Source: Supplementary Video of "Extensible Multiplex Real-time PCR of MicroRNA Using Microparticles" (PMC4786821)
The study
The authors make porous polyethylene glycol hydrogel particles (LEM-PINs, about 200-500 µm across, roughly hemispherical) that carry an immobilised forward primer for one microRNA and an engraved, non-fluorescent identity code. Several particles share one PCR chamber containing cDNA made from microRNA, a universal reverse primer and SYBR Green master mix. No living cells are filmed.

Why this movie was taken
To show particle-based PCR running in real time. It is a single greyscale panel, apparently the fluorescence view of the chamber; SYBR Green I fluoresces when bound to double-stranded DNA. The round objects include the particles. In the paper a fluorescence image was saved at each cycle (3 s at 95 °C, 11 s at 60 °C, 40-50 cycles), so the 40 frames are probably one per cycle, but this is not stated. No clock or scale bar is printed. The caption does not say which targets, concentrations or particles are shown; a multiplex run is likely but unconfirmed.

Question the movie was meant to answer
Does fluorescence in each particle and in the surrounding solution change over the run, and if so, when and where?

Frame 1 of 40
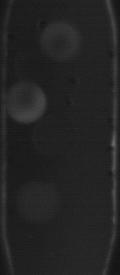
The chamber holds a PCR in which amplification should be confined largely to porous PEG hydrogel particles, each carrying a tethered forward primer for one microRNA. The cDNA template, polymerase, universal reverse primer and SYBR Green diffuse in through the pores. At each cycle, heating separates the strands; on cooling, primers anneal and polymerase extends them. One product strand remains anchored to the gel, so SYBR Green bound to the duplex should light up only particles whose target is present, and earlier when there is more template. The run tests when each particle crosses that threshold and whether the solution, which lacks free forward primer, stays dark.

At the start, the solution is dim, so it contains little dye-bound duplex. Three particles are clear, and a very faint arc below the middle one may mark another. The particle against the wall is brightest, standing about twice as far above the solution as the upper one, and the lower one is a little weaker still. If this is the first cycle, such differences are baseline rather than amplification, probably from dye weakly binding primer, or from differences in primer loading, gel or focus. The darker interiors of the two brighter particles may be gel that dye and mix have not yet reached, or may reflect the engraved code or uneven primer. Signal must therefore be judged as each particle's rise above its own baseline.

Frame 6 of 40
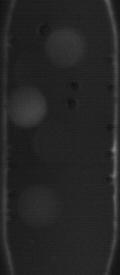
The particles are probably still equilibrating with the PCR mix, and amplification is not yet visible. The dim cores of the upper and wall particles fill in over the first three or four frames, then stay nearly even, while the wall particle's bright rim fades slightly. This fits SYBR Green soaking inward: dye binding weakly to tethered primer near the surface would be held back, then spread to the core. Diffusion across one or two hundred micrometres of gel, slowed by binding, could plausibly take this long, although a focus change during heating could also even out the profile. Dark centres that disappear are unlikely to be the engraved code or a fixed primer gradient.

No particle rises steadily overall, their ranking is unchanged and the solution stays dim. Any duplex copied so far is below detection, as expected in early PCR cycles. The small dark spots enlarging in the solution and along the walls are probably gas bubbles released by heating.

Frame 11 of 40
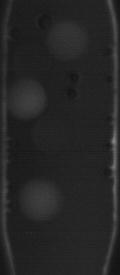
The lower particle has begun detectable amplification: its tethered primer is being extended into enough duplex for SYBR Green to report. It stays near baseline through frame 8, is slightly brighter by frame 9, then climbs in larger steps, passing the upper particle and nearly matching the wall particle by frame 11. That accelerating rise fits PCR copying emerging from background, whereas dye soaking in should slow as it equilibrates. The particle with one of the weakest baselines rises first, so starting brightness did not predict amplification.

The upper and wall particles stay flat or dim slightly in the same mix, so a chamber-wide dye or lighting change cannot explain the rise. The lower particle's target is probably the most abundant, although primer efficiency or nonspecific product could contribute. Its glow is strongest centrally, probably because the domed gel is thickest there, suggesting copying throughout its depth. The solution remains dim, consistent with product staying anchored.

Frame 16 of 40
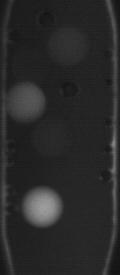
The lower particle passes through its steepest amplification, and the wall particle has begun its own rise. The lower particle's gain grows frame by frame up to frame 14, at first by about 1.7-fold per frame, close to the doubling expected if each frame is one cycle. Its steps are smaller through 15 and 16, so copying has probably just left its exponential phase: anchored strands re-pair with their complements, and new templates must diffuse through the gel to reach unused tethered primers.

The wall particle stays near baseline until about frame 13, then brightens clearly by 15 and 16, about four frames after the lower one. If each frame is a cycle and efficiencies match, that delay would mean roughly ten to sixteen times less template, though primer loading or nonspecific product could also shift it.

The faint arc now shows as a complete dim disc, confirming a fourth particle. It has probably begun to amplify, since it stands about twice as far above the solution as before and gains most at its centre, but the gain is still small. The upper particle stays flat and the solution dark, so duplex is still accumulating in particular gels rather than chamber-wide.

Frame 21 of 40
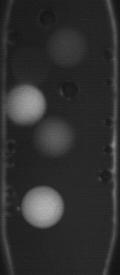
The lower particle has reached plateau, the wall particle is catching up, the fourth is clearly amplifying and the upper one has just started. The lower one gains almost nothing after frame 18. Its outer zone has filled in and its edge has sharpened, although its centre is still brighter. Accessible tethered primer is probably running out or re-pairing of anchored strands is blocking priming; limited dye or detector compression could also flatten it, and a focus change could sharpen the edge.

The wall particle brightens fastest around frames 17 and 18, then in shrinking steps, and reaches about four fifths of the lower one's level. The fourth particle leaves its baseline around frame 17, three or four frames after the wall particle, probably reflecting still less template. Its signal peaks at its own centre rather than facing its bright neighbour, arguing against scattered light or leaked product. The upper particle, flat until about frame 19, is now slightly brighter, most at its centre, so its own target is probably being copied.

The solution brightens very slightly around the glowing gels and less at the far end of the chamber, which suggests spilled light rather than free product. A barely visible disc above the wall particle may be a fifth particle.

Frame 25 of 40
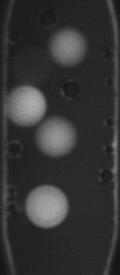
The upper particle is now amplifying steeply, so its long flat phase was a late start rather than the absence of a target. The faint rise begun around frame 21 grows in larger steps through 25, most strongly at its centre. Its tethered primer is probably being extended from very little template, although late-forming nonspecific product could give the same SYBR Green signal.

The four onsets now fall near frames 10, 14, 17 and 21. Each gel's early rise grew about 1.6- to 2-fold per frame, so priming efficiencies look broadly alike and the three- to four-frame spacing could reflect stepped template amounts, roughly tenfold apart if each frame is a cycle. In related primer-carrying gel particles, a serial dilution gave a constant spacing of 3.5 cycles (PMC5749795).

The fourth particle keeps accumulating duplex, in smaller steps after frame 23, so its copying is slowing. The wall particle gains little. The lower one is starting to dim at its centre while its outer zone holds, with bleaching or dye shared among more duplex as possible contributors. The suspected fifth particle is slightly brighter than the solution beside it, mainly on the sides facing the wall and upper particles, so this is probably their spilled light rather than its own product.

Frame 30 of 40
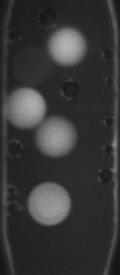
The upper particle passes through its steep phase and approaches plateau, packing its gel with SYBR Green-bound duplex despite starting last. It gains most through frame 27, then in shrinking steps to frame 30, overtaking the fourth particle and about matching the wall particle. The fourth particle has levelled off lower, so plateau height does not follow onset order. It probably reflects usable primer, gel thickness or focus, and only onset timing can report template.

The lower particle keeps losing signal, gradually and most at its centre, so its profile flattens. The wall particle holds its level. Dye shared with newly formed duplex could contribute, but should affect all the plateaued gels; bleaching or heat-driven loss of anchored strands are alternatives.

The disc above the wall particle is now clearly outlined, confirming a fifth particle, perhaps a negative control or very late starter. It has brightened along with the upper particle, but to less than a tenth of that gel's signal, and most on the side facing it, so light spilling from its neighbours probably accounts for most of the gain. Weak product of its own cannot be excluded. The solution is only slightly brighter, again mostly near the glowing gels, so detectable product still appears confined to them.

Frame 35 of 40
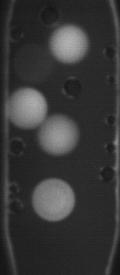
All four amplifying gels are now at plateau, so further cycles add little or no detectable SYBR Green-bound duplex. The upper particle holds its level soon after frame 30, while the fourth and the wall particle dim by only two or three per cent.

The lower particle, first to amplify, fades faster, by nearly a tenth over these frames. Its centre is now dimmer than the fourth's, although its whole disc is still slightly brighter. Because no other gel is still rising, dye being drawn off by newly made duplex becomes a weaker explanation. Repeated heating may be detaching anchored strands or leaving fewer re-paired at each readout; in another solid-phase PCR, on a chip surface, nearly 60% of the tethered primer was lost over 40 high-temperature cycles (PMC11123353). Bleaching should also dim the wall particle comparably, which it does not. Any strands released would be diluted in the solution, which shows no matching gain.

The faint fifth disc creeps up only slightly, about fourteen frames after the upper particle's onset, with no steep phase. It probably lacks its target, as a negative control would, and argues against nonspecific product forming inevitably in every gel.

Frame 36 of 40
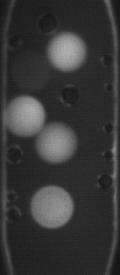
The four amplified gels remain at plateau, with no new SYBR Green-bound duplex detectable from frame 35 to 36. The upper and wall particles stay brightest, the fourth and lower ones stay dimmer, and any further fading of the lower particle is too small to judge over one frame.

The particles, bubbles and chamber walls all shift together, so the chamber or camera moved; the gels were not carried by flow. Each gel keeps its brightness and internal profile after the shift, as expected if the signal comes from duplex held in its network. The move is too short to rule out uneven illumination across the chamber.

The fifth disc stays barely above the solution and the solution stays dark, so this frame adds no sign of a late start or of detectable product building up outside the gels.

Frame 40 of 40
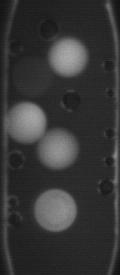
The run ends with the four amplified gels at plateau, with no second rise in SYBR Green-bound duplex. All four dim together by about five per cent over these last frames, the lower one a little more. A shared fall points to a common cause, such as bleaching, falling illumination or heat loss of anchored strands or dye. Over its whole plateau, however, the lower particle has lost more than a quarter of its rise, mostly from its inner region, against a tenth or less in the others. That fits loss or poorer re-pairing of anchored strands after the most cycles at high product, but a focus change cannot be excluded.

The lower particle also slides about a twentieth of its diameter relative to the bubbles, beyond the shared chamber shift, continuing a slow drift that now totals over a third of its diameter. Its glow travels with it, leaving no visible trail, as expected for duplex held in the gel.

The fifth gel stays faint and never shows a steep rise, consistent with absent target or failed priming, and the solution shows no further gain. Clear amplification was therefore confined to four gels. Their staggered onsets probably carry the template information, whereas final brightness does not preserve that order.

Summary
Each porous PEG gel acts as a separate PCR compartment. Template, polymerase, universal reverse primer and SYBR Green diffuse in, tethered forward primer is extended, and the product stays anchored, so dye-bound duplex reports amplification inside that gel. Times are in frames, which are probably cycles.

Through about frame 8, no gel showed detectable amplification. The dim cores of the upper and wall particles filled in by frames 3-4, probably as dye or reagents equilibrated. The lower particle then began rising near frame 9-10, the wall particle near 14, the fourth near 17 and the upper near 21. Each early rise grew about 1.6- to 2-fold per frame, close to one doubling per cycle, and then slowed, as expected when usable primer runs out or anchored strands re-pair before priming. The lower particle levelled off around frame 18, and all four were at plateau by about frame 31. The lower one faded from about frame 23 and the others slightly near the end. A faint fifth disc brightened a little, without a steep rise. The solution brightened only slightly, mostly close to the glowing gels.

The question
Fluorescence changes clearly in four particles, at different times. The solution's small gain is probably light spilling from the gels, since the far end of the chamber gains least. The movie answers when and where clearly. Frame 1 gives the baseline, and frame 11 shows the lower particle rising while the others stay near theirs. Frame 25 shows the wall and fourth particles bright and the upper one climbing, and frames 35 and 40 show plateau beside a dim solution and the faint fifth disc.

What the rises mean is answered only partly. Onsets three to four frames apart, with similar early growth, fit template amounts stepped about tenfold, but no targets, concentrations or standards are shown, and SYBR Green cannot separate specific from nonspecific product. The fifth disc may be a negative control.

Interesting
1. The lower particle, first to amplify, loses more than a quarter of its rise after about frame 22, mostly from its inner region, while the others lose a tenth or less. Repeated heating may detach anchored strands, as reported for tethered primer in another solid-phase PCR (PMC11123353), or reduce their re-pairing. The fading is fairly certain, the cause is not. Compare gels cycled without light, illuminated without cycling, and given fresh dye afterwards.

2. Gels lying almost touching behave differently. The fourth starts three or four frames after its neighbour, the wall particle, and glows from its own centre, whereas the fifth gains mainly on the sides facing bright neighbours. Tethering probably prevents product from seeding neighbours, and the fifth's gain is probably mostly spilled light. I am moderately confident, because a small leak could have hastened the fourth's onset or weakly lit the fifth. Vary the spacing between a target-positive gel and a blank gel or one carrying the same primer, and compare signals.

3. Plateau brightness does not follow onset order: the upper particle starts last but ends among the brightest. Usable primer or gel thickness may set the ceiling. The mismatch is clear, the explanation a guess. Measure primer loading and thickness per gel, then run one target across a dilution series.

